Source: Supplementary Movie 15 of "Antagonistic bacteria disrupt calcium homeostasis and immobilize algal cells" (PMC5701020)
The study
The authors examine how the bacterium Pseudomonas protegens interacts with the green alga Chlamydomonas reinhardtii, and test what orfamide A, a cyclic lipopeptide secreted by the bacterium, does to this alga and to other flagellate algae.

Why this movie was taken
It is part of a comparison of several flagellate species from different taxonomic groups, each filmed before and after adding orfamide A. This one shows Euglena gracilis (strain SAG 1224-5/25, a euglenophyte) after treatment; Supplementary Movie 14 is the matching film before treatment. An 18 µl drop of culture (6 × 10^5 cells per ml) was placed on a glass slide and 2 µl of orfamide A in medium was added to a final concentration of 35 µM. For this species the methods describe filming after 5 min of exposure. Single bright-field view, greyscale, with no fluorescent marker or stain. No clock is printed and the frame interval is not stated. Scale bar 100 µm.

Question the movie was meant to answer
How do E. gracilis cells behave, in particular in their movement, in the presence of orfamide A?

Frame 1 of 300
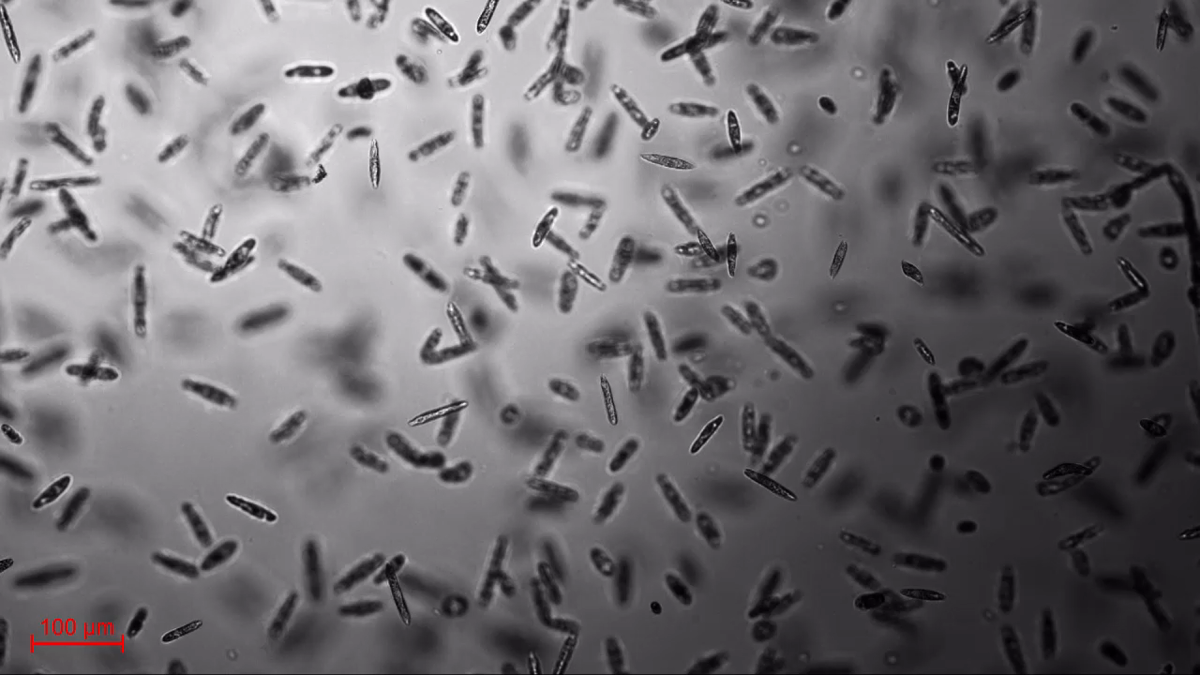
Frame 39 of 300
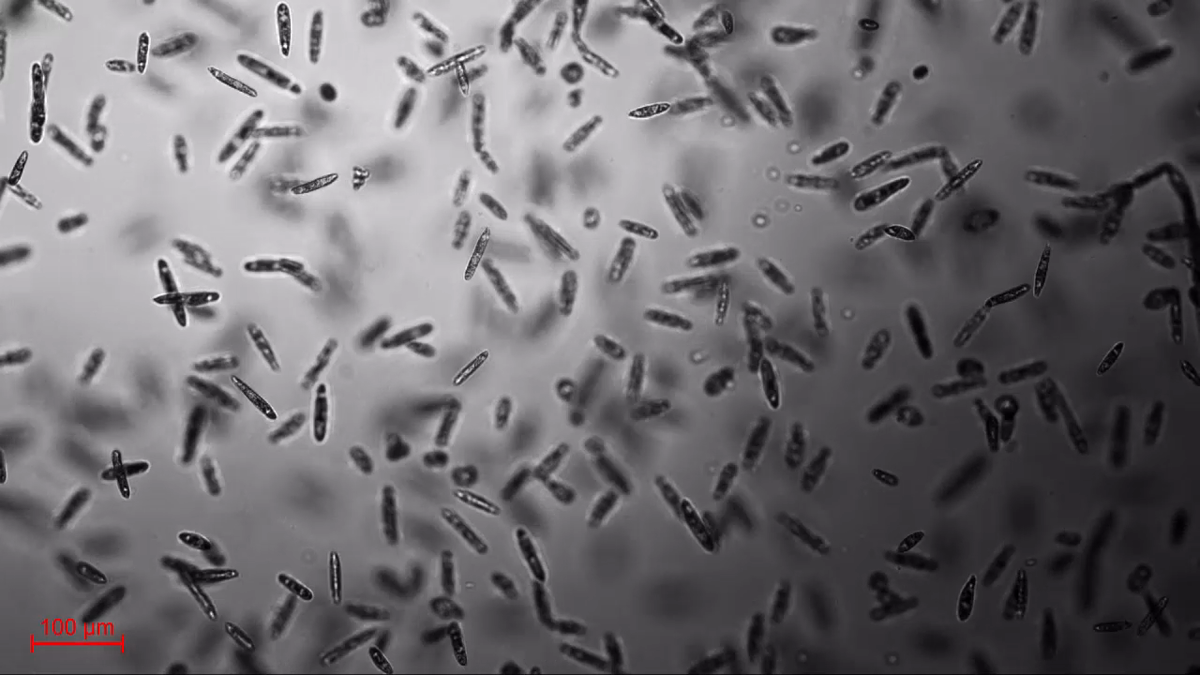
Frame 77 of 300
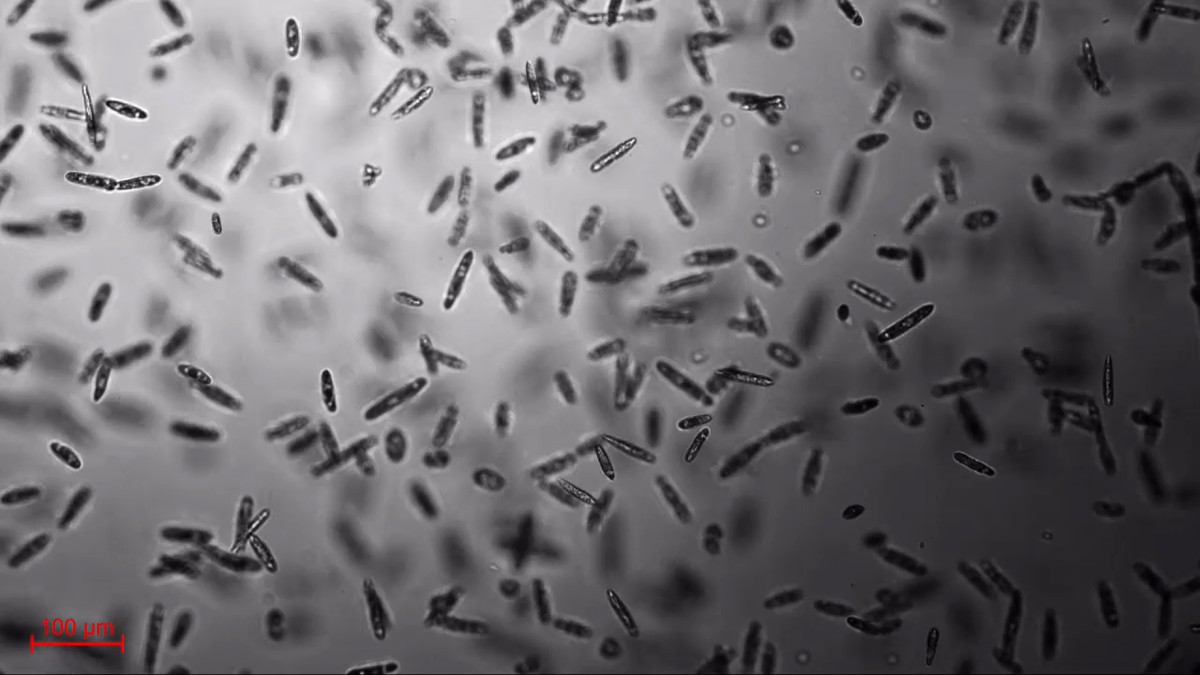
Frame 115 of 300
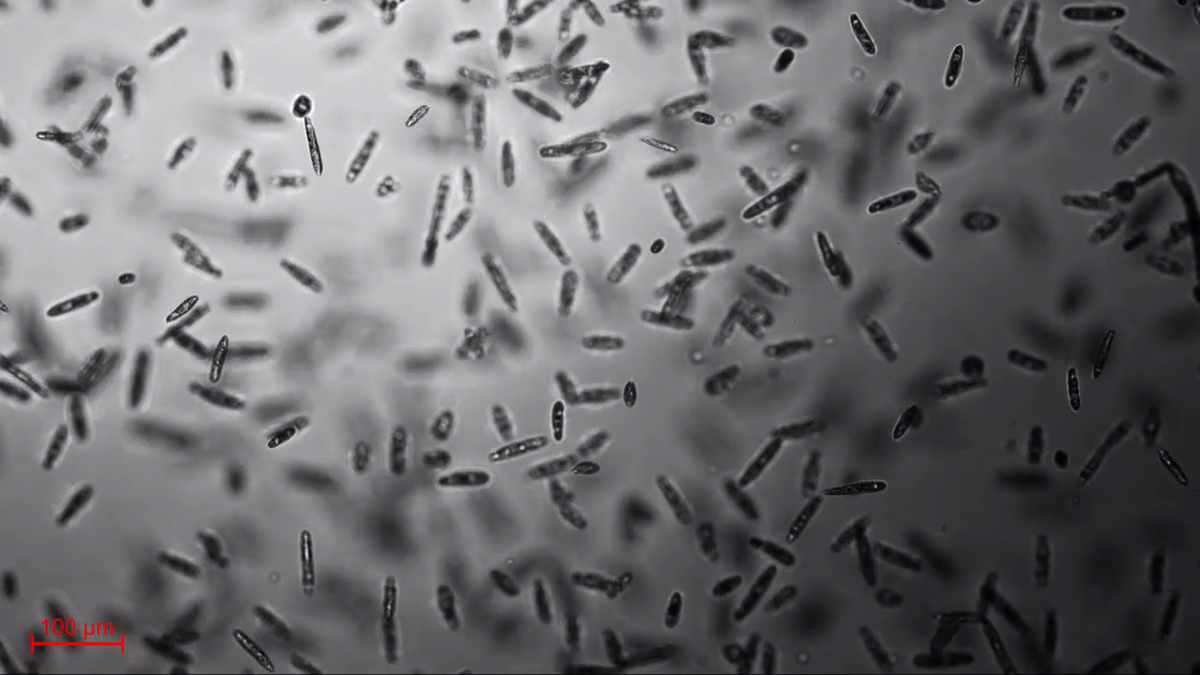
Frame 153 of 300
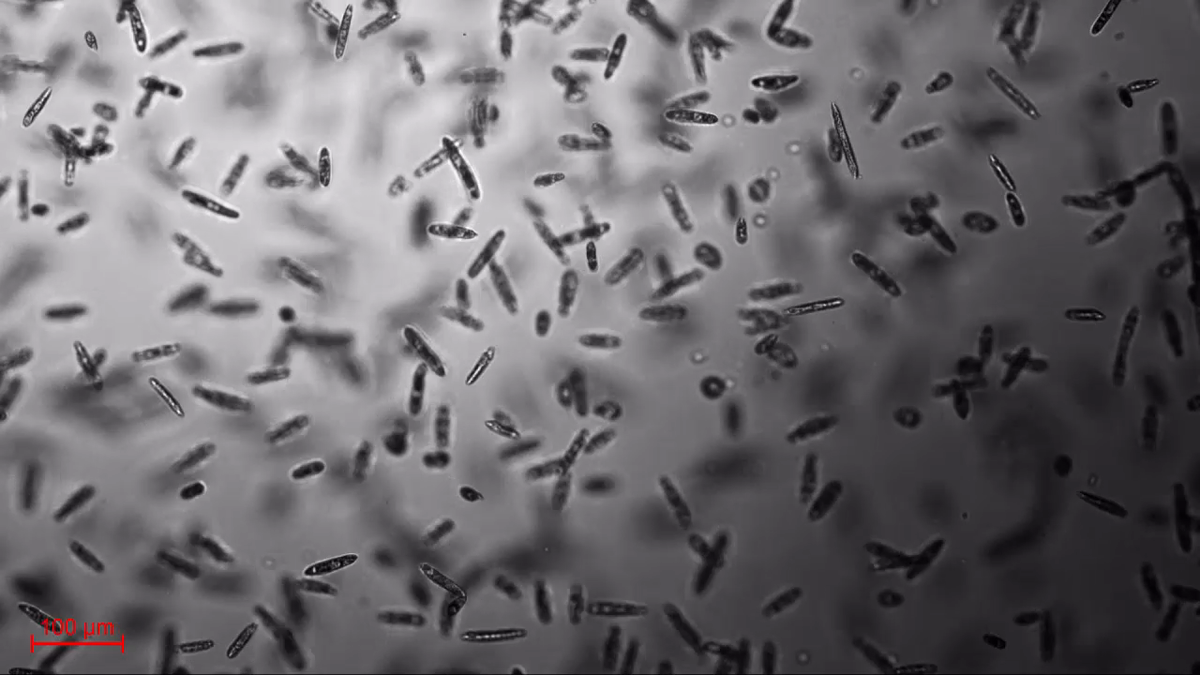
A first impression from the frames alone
Larger and longer-lasting resting group after orfamide A, although swimming cells keep normal thrust. Seen: straight-running cells advance about 10 µm per frame throughout, while many others hold their place. My earlier comparison with the untreated film gave about 29% versus 9% of isolated cells unchanged over 9 frames, and nearly half versus about a tenth of initial resting profiles lasting 60 frames. Some resting cells leave, so rest is not always terminal. Inference: if real, the lipopeptide shifts cells between swimming and surface attachment, for example through altered surface wetting, mucilage secretion or flagellar adhesion, rather than slowing the beat. A time-averaged speed of swimmers alone would miss this. Waiting time and focal depth differ between the two films and could produce the same result.

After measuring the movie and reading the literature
Resting Euglena also accumulate without orfamide A
More Euglena cells rest in the film taken after a bacterial compound was added, but resting cells also build up during the untreated film, so the longer wait before the second film may explain the difference and no available control can decide.

The test that would decide this is missing: no solvent or untreated Euglena drop was filmed at 5 min. Everything below compares one treated with one untreated film.

After orfamide A the drop holds swimmers and a layer of cells that stay put. The layer is real: 20-25% of the cell-covered area is unchanged over nine frames, against under 1% by chance, and 67-75 objects persist through 60-frame windows. The untreated film starts at about 4%. The first reader saw a true difference.

The untreated film is not steady, however. At matched blur its resting share climbs from 4.3% to 9.1% and its static objects from 21 to 39 in 225 frames, in all four quadrants, with sharpness and brightness flat. Late frames show slender cells lying in place that were absent at the start. No orfamide is present. A straight line meets the treated mean near frame 401 by count or 558 by area. At usual speeds and 8-9 µm per frame that would be tens of seconds, though this is inference without a clock. The treated film came after 5 min. A comparison of drops at different ages cannot credit the compound.

Several measurements go against simple settling. The untreated film never reaches the treated level and its last point drops; the treated share falls with time. Residence is somewhat longer in the treated film: after 60 frames 169 of 339 resting objects remain against 48 of 111, with chance at about 5% and 11% (pooled). With lighter blur the 30-frame ranges do not overlap. The treated 'half' holds; the untreated 'tenth' does not. Blur-matching is approximate, because the treated film is focused off the resting layer. Swimmer speeds look alike, but with 30 and 28 segments and wide scatter.

Pedinomonas minor, also filmed after 5 min, shows a higher static share after treatment, while Chlamydomonas with methanol, filmed within a minute, stays near 1%. Both fit waiting time as well as orfamide; the P. minor strain is non-axenic.

The paper scores Euglena only as motile and leaves methanol controls unshown; Fig. 2 shows Chlamydomonas alone, and the supplement's text never mentions Euglena. Untreated Euglena adhering to glass within two minutes is in print.

Verdict: a genuine difference, most likely from drop age and focus (about 65%), with an orfamide effect possible (17%) but untested. Surface attachment, wetting, mucilage and flagellar adhesion were not seen or tested.

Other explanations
1. Orfamide A itself increases resting or attachment: about 17%. For: higher share throughout, longer survival (169 of 339 vs 48 of 111 at 60 frames), P. minor static share also higher. Against: the rise begins without it; the paper says methanol controls did not influence motility (not shown). Untested: no matched control.
2. Focus or field alone: about 8%. For: the treated resting layer is blurred, and a fibre is in that field only. Against: a 1.5- to 4.7-fold gap survives blur-matching, though that matching is approximate and cannot restore cells outside the focal depth.
3. Mechanical disturbance, dilution or solvent from adding 2 µl: about 5%. The Chlamydomonas methanol pair is flat but is another species and a shorter wait.
4. Mixtures or something else: about 5%.
Lamp-driven stopping is a variant of the best explanation and cannot be separated from settling; it fits a rise in one film and a decline in the other. Under 10% of cells stopping or rotating on the spot during blue-light experiments is published.

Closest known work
Nearest opened: PMC9986316 (passages): untreated E. gracilis between glass plates; some tracked cells disappeared or adhered to the upper glass within 120 s (the class that left focus or adhered was 14 of 79 and 30 of 81 orbits; adhesion alone is not separated in the text read). Same: spontaneous adhesion to glass without any compound. Differs: no compound, no resting fraction over time. PMC5325543 (passages): under 10% of E. gracilis stopped or rotated on site; speeds 50-140 µm/s; no surface accumulation measured. PMC9687118 (passages): percent-motile cells as a 10-min endpoint with solvent controls; E. agilis and metals. PMC5701020 (source, opened). PMC7528813, PMC13413957, PMC11009677: search results only. Left as new: a rise of resting cells in 1 untreated film, and an uncontrolled difference from 1 treated film. Seven searches found nothing on orfamide and Euglena settling.

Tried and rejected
Sharp-image residence comparison: not comparable because one resting layer is blurred and chance matching is high; repeated at common blur, where a smaller gap in the same direction remains. Dark-object tracking gave 130 of 216 static segments treated vs 1 of 35 untreated, which speaks for the first reader; set aside because it misses bright-centred in-focus resting cells, as the untreated 1 of 35 contradicts the resting cells visible in checks. First blur-matched run gave no output and the first other-species run ran out of memory; both rerun. Drift, brightness, focus change and duplicated frames do not explain the untreated rise; both films have a 3-frame cadence, so speeds per frame are averages. My earlier statements that residence is mostly a focus effect and that the gap is 2-5 fold are withdrawn and narrowed.

